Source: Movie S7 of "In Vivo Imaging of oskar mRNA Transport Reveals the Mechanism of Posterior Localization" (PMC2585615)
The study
The authors film fluorescently labelled particles in living Drosophila oocytes, mostly at stage 9 of oogenesis, and use drugs and mutants to ask how oskar mRNA travels inside the cell.

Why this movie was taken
It tests the role of microtubules. Wild-type females expressing GFP-Stau (a GFP-tagged RNA-binding protein used to mark oskar mRNA particles) were fed colcemid, a microtubule-depolymerising drug, overnight at 100 µg/ml. A 10 s UV pulse inactivates colcemid. One part shows colcemid-fed ovaries; another shows them 50 min after the UV pulse. Each part is 45 time points, 0.999 s apart (about 45 s), single focal plane, wide-field deconvolution microscopy. The file has more frames than this and includes text cards; some parts may be repeats. Small bright dots are GFP-Stau; larger grey round structures, if visible, are yolk vesicles. Coloured lines with dots are probably tracks of selected particles (not explained in the caption). The posterior pole is to the right. Scale bar 10 µm.

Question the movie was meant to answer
How do GFP-Stau particles behave, and where are they found, with colcemid and after its inactivation?

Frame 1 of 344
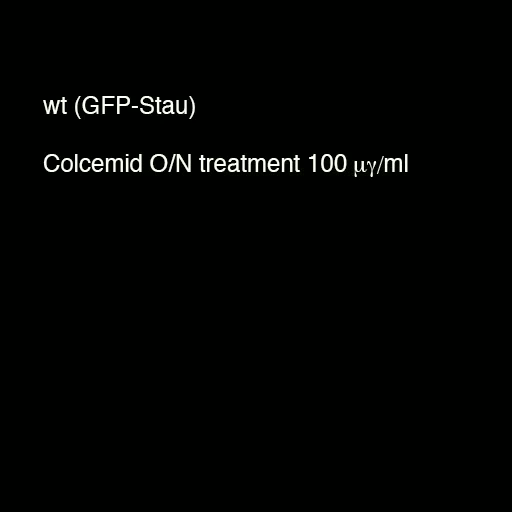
The oocyte about to be shown is a single large cell that must place oskar mRNA at its posterior pole, where Oskar protein later directs formation of the germ cells and abdomen. The mRNA travels in particles with proteins such as Staufen, an RNA-binding protein, so each GFP-Stau dot stands in for an oskar particle. From other work, kinesin-1 moves these particles toward microtubule plus ends. At stage 9 most microtubules grow from the anterior and lateral cortex, with a weak excess of plus ends pointing toward the posterior, and myosin V and actin are thought to help hold the RNA once it arrives.

Colcemid binds tubulin dimers and blocks their assembly, so dynamic microtubules shrink away. If particles need these tracks, fast directed runs should disappear, leaving only jiggling or passive drift. UV inactivates the drug, so regrown microtubules should restore the runs, which would argue against general poisoning of the cell.

No oocyte is visible yet: the title card says only that the coming cells are wild type, express GFP-Stau and had overnight colcemid at 100 µg/ml. Their microtubules are therefore presumably depleted, but tubulin is not labelled, so particle motion will be the indirect readout.

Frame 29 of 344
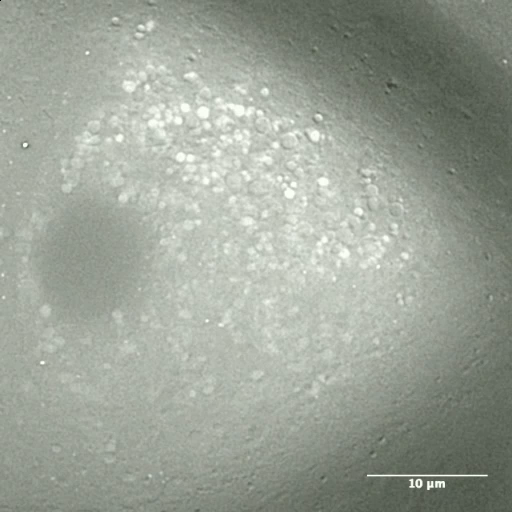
The colcemid-treated oocyte is now in view, and its oskar particles look scattered rather than gathered at the posterior. Only a few GFP-Stau dots stand out, small and sharp between and beyond the larger yolk vesicles, and no bright crescent lines the tapering posterior end. That fits a cell whose kinesin has lost its tracks, although a single focal plane, the oocyte's age or weak signal could also hide a crescent.

The smooth, dark disc about 9-10 µm across is probably the oocyte nucleus, which excludes yolk and most GFP-Stau. In other work, microtubules push the nucleus to the dorsal-anterior corner, and depolymerising drugs misplace it (PMC5414183, PMC10814754). Here it lies within 1-2 µm of a faint border that is probably the oocyte's anterior edge, but away from both lateral edges. If it is displaced, it has shifted sideways rather than left the anterior, and a face-on view would look the same. The bright GFP-Stau cluster beyond that border is probably in a nurse cell. Yolk vesicles crowd mainly along one side of the cytoplasm.

This is the first view of the cell, so it says nothing yet about particle motion.

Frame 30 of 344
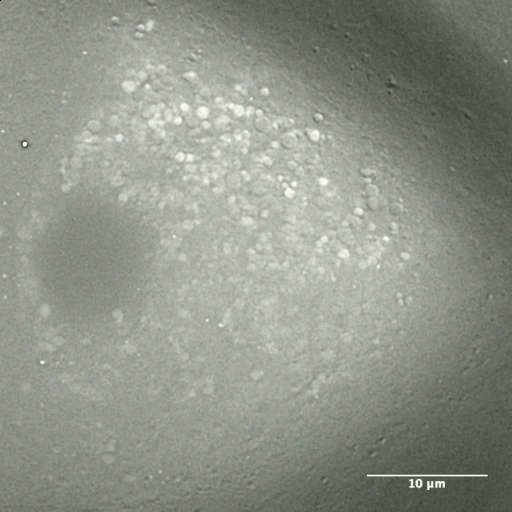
The oskar particles mostly stay where they were, as expected if colcemid has removed the tracks kinesin needs. If these frames are consecutive time points about 1 s apart, a motor-driven particle, at the roughly 0.5 µm/s known from other work, should move about half a micrometre. Instead, the GFP-Stau dots in the cytoplasm beyond the nucleus hold their places. A few dots on the anterior side shift by only about 0.2 µm or less, and not all in one direction, which looks more like thermal jiggling in a crowded cytoplasm than transport.

A dot becomes visible beside the nucleus while others fade; small particles probably drift in and out of the single focal plane. The yolk vesicles and nucleus are essentially still, so there is no sign of bulk streaming over this step. One interval cannot exclude rare runs, because even in untreated oocytes only a minority of particles move at any moment.

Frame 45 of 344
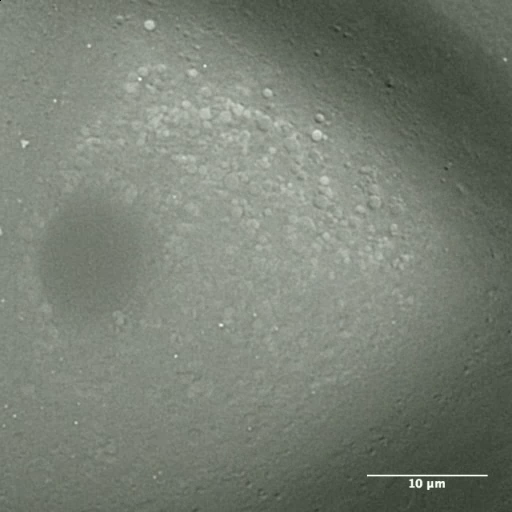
Over about 15 s the oskar particles still show no clear directed transport, which strengthens the reading that kinesin lacks usable tracks. The brightest GFP-Stau dot posterior to the nucleus ends where it began. Two dots close to the nucleus also hold position while they remain visible; at about 0.5 µm/s, a continuous run would have carried them roughly 7 µm. Particles held this still are probably trapped in crowded cytoplasm or caught on the remaining cytoskeleton, perhaps actin.

Other dots appear or vanish, especially near the anterior and among the yolk, without a traceable path. Movement through the thin focal plane is the likeliest cause, though brief runs cannot be ruled out. The yolk vesicles and nucleus shift by only a few tenths of a micrometre, so there is no substantial streaming to carry particles either. The yolk's dimming is probably bleaching of its autofluorescence, not yolk loss. No posterior crescent forms.

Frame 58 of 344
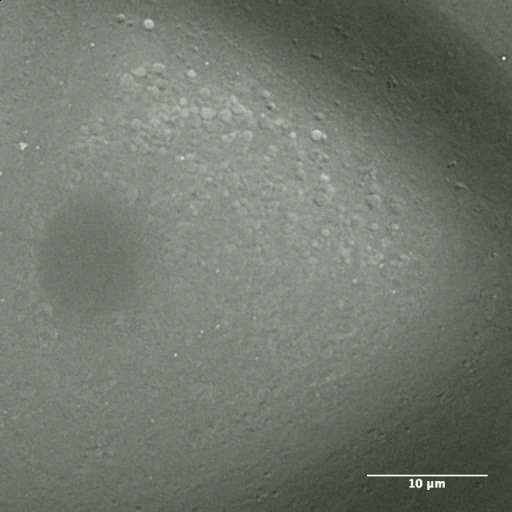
The oskar particles still go almost nowhere, so this interval adds to the case that kinesin lacks usable microtubules. If these are consecutive time points (about 13 s), the brightest GFP-Stau particle posterior to the nucleus creeps only about 0.3 µm toward the anterior. That is about twentyfold slower than motor-driven transport, and more like passive drift or being dragged with the surrounding cytoplasm. Its signal weakens, probably from bleaching or from leaving focus. Particles that appear in the cytoplasm posterior to the nucleus stay nearly fixed for several seconds, suggesting they entered the focal plane rather than arrived by a run.

A particle among the anterior-side yolk brightens without a traceable approach. The yolk vesicles dim, but some also blur or drop out while the nucleus holds its place. Bleaching alone therefore does not explain the earlier dimming; slow local rearrangement or focus drift probably contributes. Neither streaming nor posterior accumulation is evident.

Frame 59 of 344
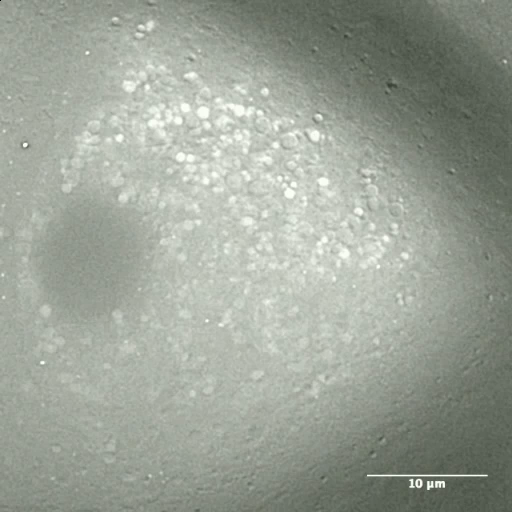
The oocyte has not changed state here; the clip almost certainly restarts at its first time point. Yolk autofluorescence and background return to full brightness in one step, and many vesicles reappear together, whereas bleached fluorophores would not recover this way within a second. The same nucleus in nearly the same place also argues against a switch to another, UV-treated oocyte.

If so, the two frames bracket the whole pass in reverse. It holds 30 evenly spaced time points, or about 29 s at 1 s apart, and the oskar particles have gone almost nowhere in that time. The brightest GFP-Stau particle posterior to the nucleus differs by only about 0.3 µm between the two ends; sustained motor transport could have covered about 14 µm. A bright yolk vesicle near the lateral edge also keeps its place, so cytoplasmic flow is weak. The GFP-Stau cluster anterior to the nucleus hardly moves either, but it lies beyond the oocyte's anterior border, probably in a nurse cell, and does not report on this cytoplasm.

The nucleus looks slightly wider at the start, supporting focus drift as part of the earlier yolk loss. Neither end shows a posterior crescent.

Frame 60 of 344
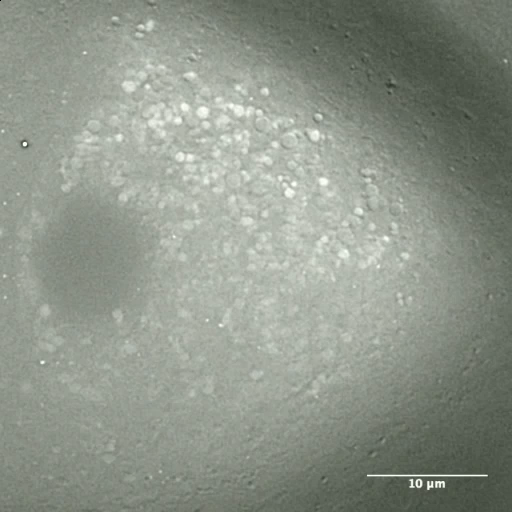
The oskar particles again stay essentially in place. This step closely matches the first one of the earlier pass, so it is almost certainly the same second replayed and not independent evidence. The GFP-Stau pair posterior to the nucleus holds position, as does the dot beside the nucleus on its anterior side. Dots farther toward the anterior shift by only about 0.1-0.2 µm, some in opposite directions. That scatter fits thermal jiggling better than kinesin pulling cargo along tracks or a shared cytoplasmic current.

A GFP-Stau dot on the posterior side of the nucleus becomes more distinct without a visible approach, probably by moving slightly within the focal depth. Yolk and background dim together while the vesicles keep their arrangement, so bleaching on the first exposures is the likely cause. The repeated dimming supports the restart reading and gives no sign of microtubule recovery.

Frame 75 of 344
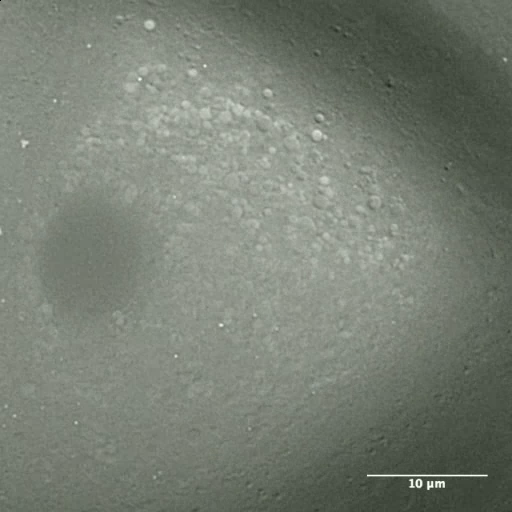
The oskar particles remain confined rather than transported, as expected if kinesin has no usable tracks. This stretch is probably the replay of the earlier 15 s, so it adds detail rather than an independent test. The brightest GFP-Stau particle posterior to the nucleus stays in place throughout. Two others, on the posterior side of the nucleus where the yolk thins, are visible together for several seconds, and each strays only about 0.2-0.3 µm. One then fades in place, while the other fades and shows again at nearly the same spot, so a small shift in depth explains it better than a run.

The nucleus shows a cross-section roughly 1 µm narrower, and some yolk vesicles blur while others sharpen. The focal plane has probably moved relative to the cell, so dots newly seen near the anterior need not have travelled there. Vesicles near the lateral edge barely shift, which argues against strong streaming, and no posterior crescent appears.

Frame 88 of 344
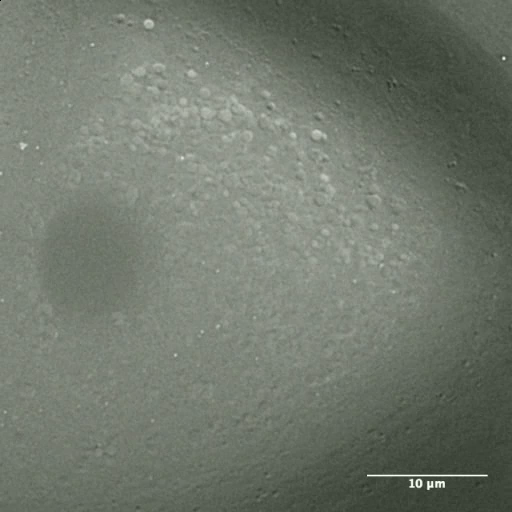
The oskar particles stay confined to the end of what is almost certainly the replayed clip, so this interval reinforces the picture of kinesin without usable tracks but does not test it again. The brightest GFP-Stau particle posterior to the nucleus creeps about 0.3 µm toward the anterior while dimming, and another lasting one a few micrometres away stays within about 0.1 µm. They do not move together, so no single current sweeps them along. Particles in the yolk-poor cytoplasm stray only about 0.2 µm over 12 s, more like jiggling in a confining cytoplasm than transport.

A GFP-Stau dot sharpens abruptly among the yolk without a visible approach, and a few appear near the posterior yolk. These most likely entered the focal plane; they remain isolated and form no crescent.

Both passes contain the same 30 time points rather than 45. At about 1 s apart, the treated oocyte is sampled for only about half a minute, which limits how firmly rare runs can be excluded.

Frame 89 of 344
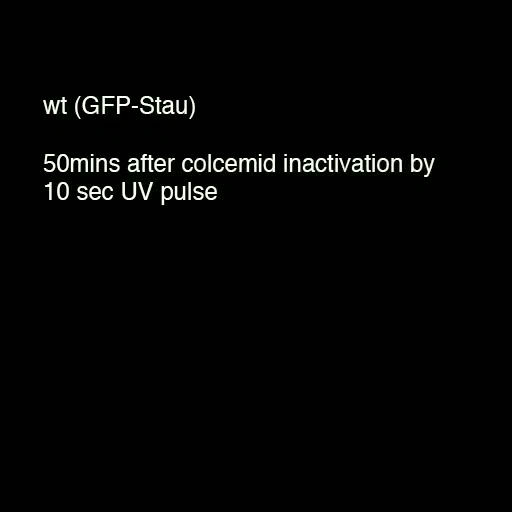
The experiment now moves to recovery: the next oocytes have had 50 min since a 10 s UV pulse inactivated their colcemid. No cell is visible on this card, so nothing can yet be said about their particles. It does follow the second pass directly, which supports reading that pass as a replay of the colcemid clip.

From other work, UV converts colcemid into a form that barely binds tubulin. The released tubulin can then polymerise again, mostly from minus ends held at the anterior and lateral cortex, and 50 min should be ample for new tracks to form. If lost tracks are what stalled the oskar particles, some GFP-Stau dots should now make straight runs of several micrometres, independently of neighbouring yolk. Particles moving together with the yolk would instead suggest flow, which kinesin can also drive. A posterior crescent may need longer, because transport is only weakly biased.

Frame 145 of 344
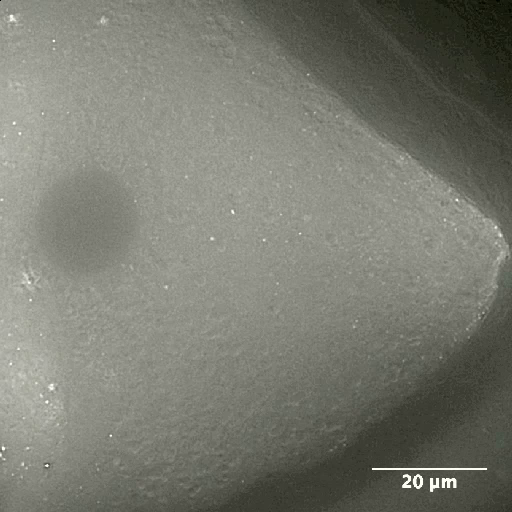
In the oocyte imaged 50 min after colcemid inactivation, some oskar particles lie at the posterior, where they were not evident in the treated cell. GFP-Stau dots bead the cortex at the posterior tip and extend a short way along both flanks in a thin, patchy line, while others remain scattered through the cytoplasm. The bright clusters at the anterior lie across the oocyte's border, probably in nurse cells, which supply the oocyte with oskar mRNA. Renewed kinesin transport on regrown microtubules, followed by cortical capture, could produce the partial posterior enrichment. But this is probably a different oocyte, so some RNA may have been anchored there before or throughout the drug treatment.

The nucleus, the dark disc, sits against the anterior border but well away from both lateral edges. It may be displaced sideways, or the cell may be viewed face-on. It measures about 18 µm by the printed 20 µm bar, nearly twice my earlier estimate; oocyte age, section depth or scaling could explain that.

This first view cannot show whether directed runs have returned.

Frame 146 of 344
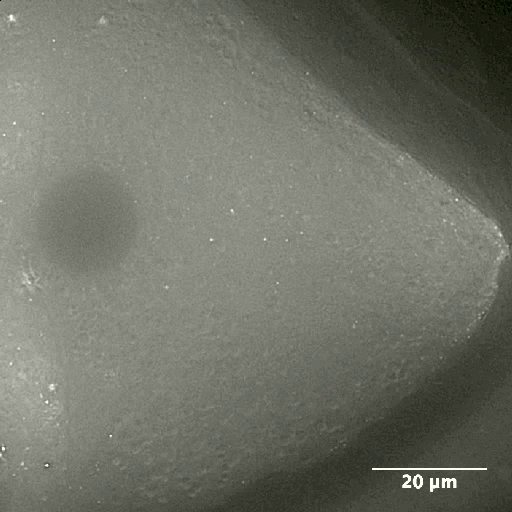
The oskar particles show no clear directed run over this first step after recovery, which does not yet show whether kinesin is working again. If the frames are about 1 s apart, a motor-driven particle at about 0.5 µm/s should advance about half a micrometre. The traceable GFP-Stau dots in the cytoplasm posterior to the nucleus shift by only about 0.1-0.3 µm. A few edge toward the posterior, but the brightest ones barely move, so this could be jiggling, weak flow or slow transport. Faint particles are hard to follow at this scale and could move further unnoticed.

One particle appears midway between the nucleus and the posterior pole, while another near the anterior fades. Neither has a traceable path, so both probably crossed the focal plane. The particles beading the posterior cortex keep their places, as expected if they are anchored there. The cytoplasm dims throughout, probably from bleaching. Because only a minority of particles move at any moment even in untreated oocytes, about 12% in one study (PMC5643094), one interval is too short to judge recovery.

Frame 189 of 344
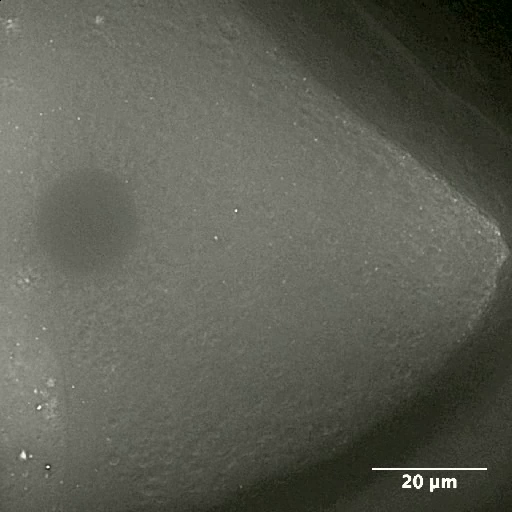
Motor-like transport has returned in the recovered oocyte, at least for a few oskar particles, as expected if microtubules have regrown. In the posterior half, one GFP-Stau particle appears midway through this 43 s stretch and moves about 3 µm toward a flank, the first 2 µm at about 0.9 µm/s, then slows. Nearer the posterior, another makes a short burst away from that flank and stalls after about 2.3 µm. In the last seconds a third, starting close to where the second did, travels about 5 µm the opposite way at about 0.8 µm/s. Opposing runs from nearby starting points are hard to explain by streaming, and the nucleus stays still.

Most other particles turn over more than they travel. Several appear, stay within a few tenths of a micrometre for 10-20 s, then fade, so many are probably crossing the focal plane. The brightest one posterior to the nucleus and its neighbour creep only 0.6-0.8 µm toward the posterior. Interior particles nevertheless wander about 0.5 µm over 12 s, more than in the treated oocyte, although resolution differs.

The cortex keeps its posterior particles in place. Individual dots along the flank and tip hold position for at least half a minute while dimming, probably from bleaching, and the line does not visibly thicken.

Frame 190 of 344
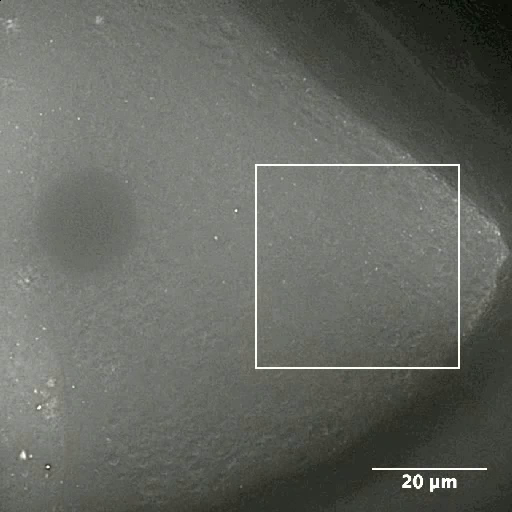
The oskar particles have not visibly moved, and the cell is paused here rather than newly still. The pass just ended ran 45 frames, matching the 45 time points, and this is almost certainly the last one held. That fits about 1 s per frame for this pass. GFP-Stau dots beyond the nucleus, including a neighbouring pair in the posterior half, keep the same positions, as do those lining the cortex. This frame therefore adds no evidence for or against recovered transport.

The authors' box singles out a roughly 35 µm region of posterior cytoplasm, taking in part of one flank but leaving out the very tip. If motors have regained tracks, particles on their way to the posterior should cross this region, whereas those at the tip may already be anchored. The region includes the opposing runs just seen, and the authors probably chose it because short runs of small, faint dots are easier to follow there. More independent straight runs of several micrometres, in particles too faint to follow in the whole cell, would strengthen the case.

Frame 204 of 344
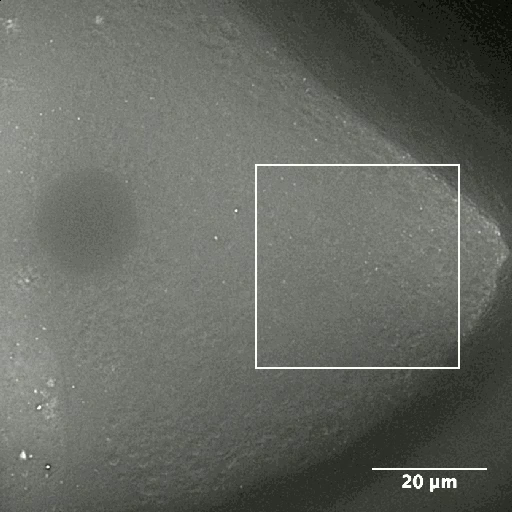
The oocyte is not being sampled over this stretch: one time point is being held, so the lack of motion says nothing about whether kinesin has tracks again. Even the colcemid-treated oocyte let its oskar particles jiggle by 0.1-0.2 µm and drift in and out of the focal plane within seconds. Here no GFP-Stau dot shifts, appears or fades, whether in the boxed posterior cytoplasm, along the cortex or near the anterior, and the cytoplasm does not bleach further. A living cytoplasm would not be that still.

The evidence on recovery therefore stays where the 45-frame pass left it: particles line the posterior cortex, and a few in the interior made short, motor-like runs while most stayed put. How common such runs are, and whether they favour the posterior, still has to be seen in the boxed cytoplasm.

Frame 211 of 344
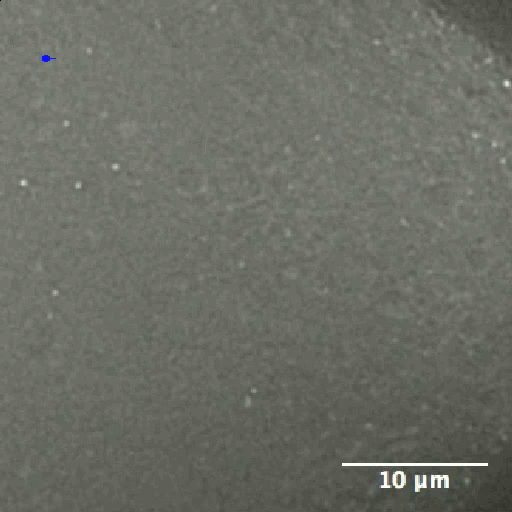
One oskar particle appears to be carried along a track toward the anterior, adding a candidate for the motor transport that returned in the recovered oocyte. The boxed posterior cytoplasm is in motion, and the authors' track follows the particle about 0.65 µm toward the anterior in one step. At about 1 s per frame, that matches motor speed. GFP-Stau dots within a few micrometres shift by only about 0.1-0.25 µm, a few of them the opposite way, so flow is an unlikely cause.

A run away from the posterior pole does not contradict recovery: in untreated oocytes particles run in many directions, with only a modest posterior excess, about 65% of tracks in one study (PMC5643094). One step is weak evidence, though. The particle is too faint to confirm beside its marker, and the same second in the whole-cell view does not resolve it. The dots at the flank cortex hardly move, consistent with anchoring.

This is the start of the earlier pass enlarged, with the same first-step dimming, so it is the same cytoplasm at the same moment and not a second sample.

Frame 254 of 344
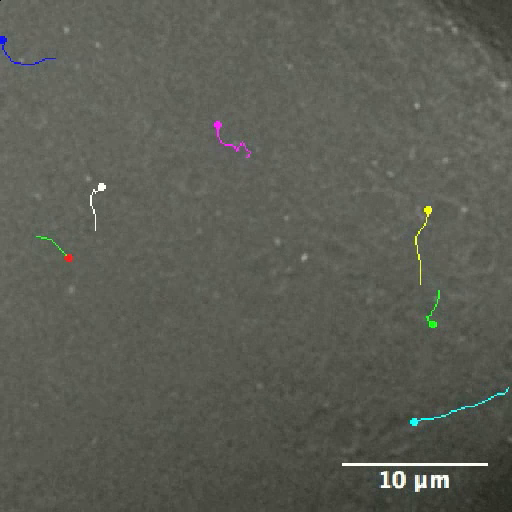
Motor-driven transport has very probably returned in the recovered oocyte, as expected if microtubules have regrown. Over about 43 s the authors' tracks follow seven oskar particles through roughly 2.5-7 µm each. Five average about 0.45-0.8 µm/s, near the 0.47 µm/s mean reported for oskar particles (PMC5125753); the other two average only 0.2-0.3 µm/s because they wander or stall. Runs are brief and start at different times: the anterior-bound particle from the last note leaves the region within about 7 s, and another wanders before moving off.

Directions are mixed. The longest run, about 7 µm, heads toward the anterior, several go sideways, and one clearly goes posteriorward. Two particles set off about 1.3 µm apart in opposite lateral directions, the second about 9 s after the first, while untracked particles nearby creep only about a micrometre, so streaming cannot explain this. Tracks of mixed polarity probably can, with any posterior bias too slight to read from seven selected particles. Dots at the flank cortex persist, consistent with anchoring.

This is the earlier pass enlarged, so it adds detail, not a second sample. Three of the seven runs could be recognised there without markers; the fainter ones rest on the authors' tracking.

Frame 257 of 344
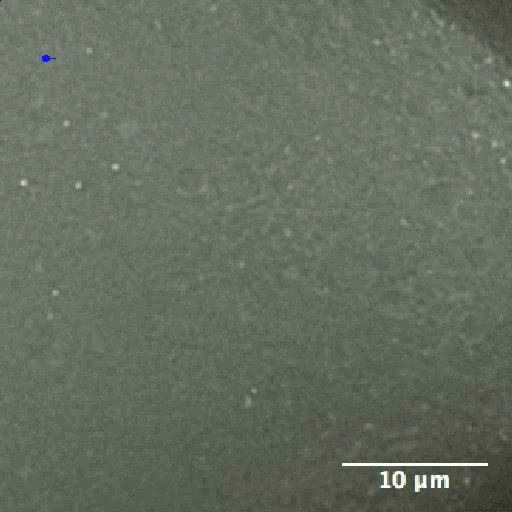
The boxed cytoplasm has almost certainly gone back to its first time point, so the same oskar run is replayed and the case for recovered transport gains no independent support. Brightness returns in one step, six of the seven tracks vanish, and the first tracked particle is back where its run began. The oocyte could not reverse bleaching and particle movements together within a second.

In the single step that follows, that particle again moves about 0.65 µm toward the anterior. The nearest bright GFP-Stau dots shift only about 0.2-0.3 µm, mostly the opposite way, so a shared current cannot be carrying it. A motor on a regrown microtubule remains the likeliest cause. Particles at the flank cortex hold still, as anchored RNA would.

Toward the posterior, one dot disappears and another appears almost 4 µm away. That is too far for a one-second motor run, so they are probably different particles crossing the focal plane.

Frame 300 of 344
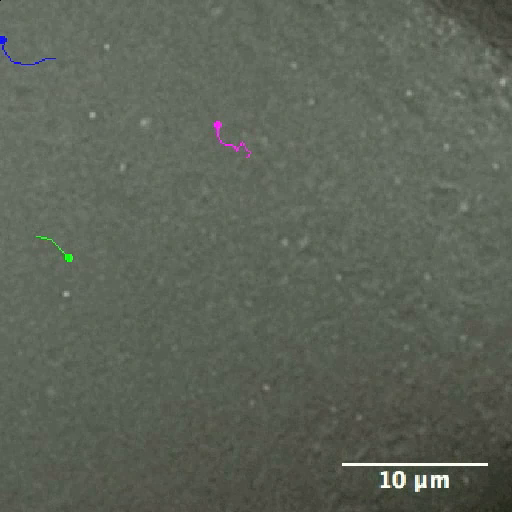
In the recovered oocyte, a few oskar particles run in short, separately timed episodes, as expected if motors work on regrown microtubules of mixed polarity. Each time point is now shown twice, so these 43 frames cover only about 22 s. One particle travels about 4 µm, toward the anterior and then sideways, reaching the edge of the region within about 6-7 s, or about 0.65 µm/s. A second wanders, then moves about 3 µm anteriorly and laterally over about 14 s, at roughly 0.3 µm/s along its path. A third starts later and heads about 2.6 µm posteriorward and away from the nearby flank in about 6 s, at 0.45 µm/s, then its track stops extending, so it may have detached, paused or left focus.

The first and third move at speeds expected of motor transport. The slow wanderer alone would be weak evidence for a motor. A bright untracked GFP-Stau particle between the runs creeps only about 1 µm posteriorward, so one shared current cannot explain the opposing movements.

This is the same stretch replayed at half speed, with three tracks so far, so it adds detail, not independent support.

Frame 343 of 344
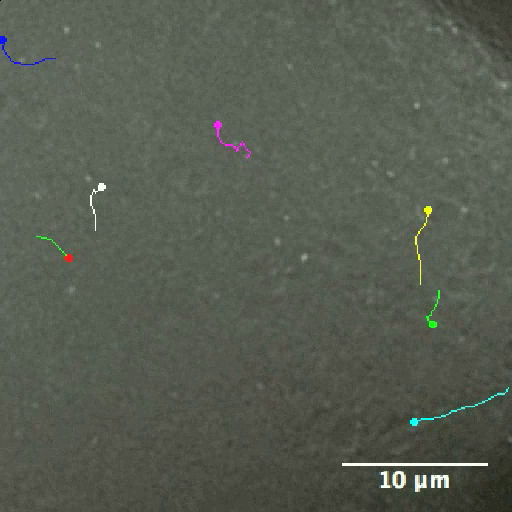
Four more oskar particles start running while the first three tracks stay stationary, as expected of motors engaging regrown microtubules in brief, independent episodes. All seven tracks from the earlier pass have now returned, confirming that this is the same pass at half speed; the interval spans about 21 s.

One particle runs about 3 µm toward the nearby flank, starting at about 0.9 µm/s, then slows and turns slightly posteriorward. Another moves about 2.4 µm away from the flank, mostly in one short burst, and stalls, while a third, starting close by about 9 s later, covers 5 µm toward the flank at about 0.8 µm/s. The longest run enters from the posterior side and heads anteriorly for 7 µm in about 14 s, with a slow phase between faster ones, perhaps a pause or track switch.

An untracked GFP-Stau particle shifts only about 0.5 µm, and a dot at the flank cortex holds still, so shared flow is unlikely. With tubulin unlabelled, microtubule regrowth remains an inference.

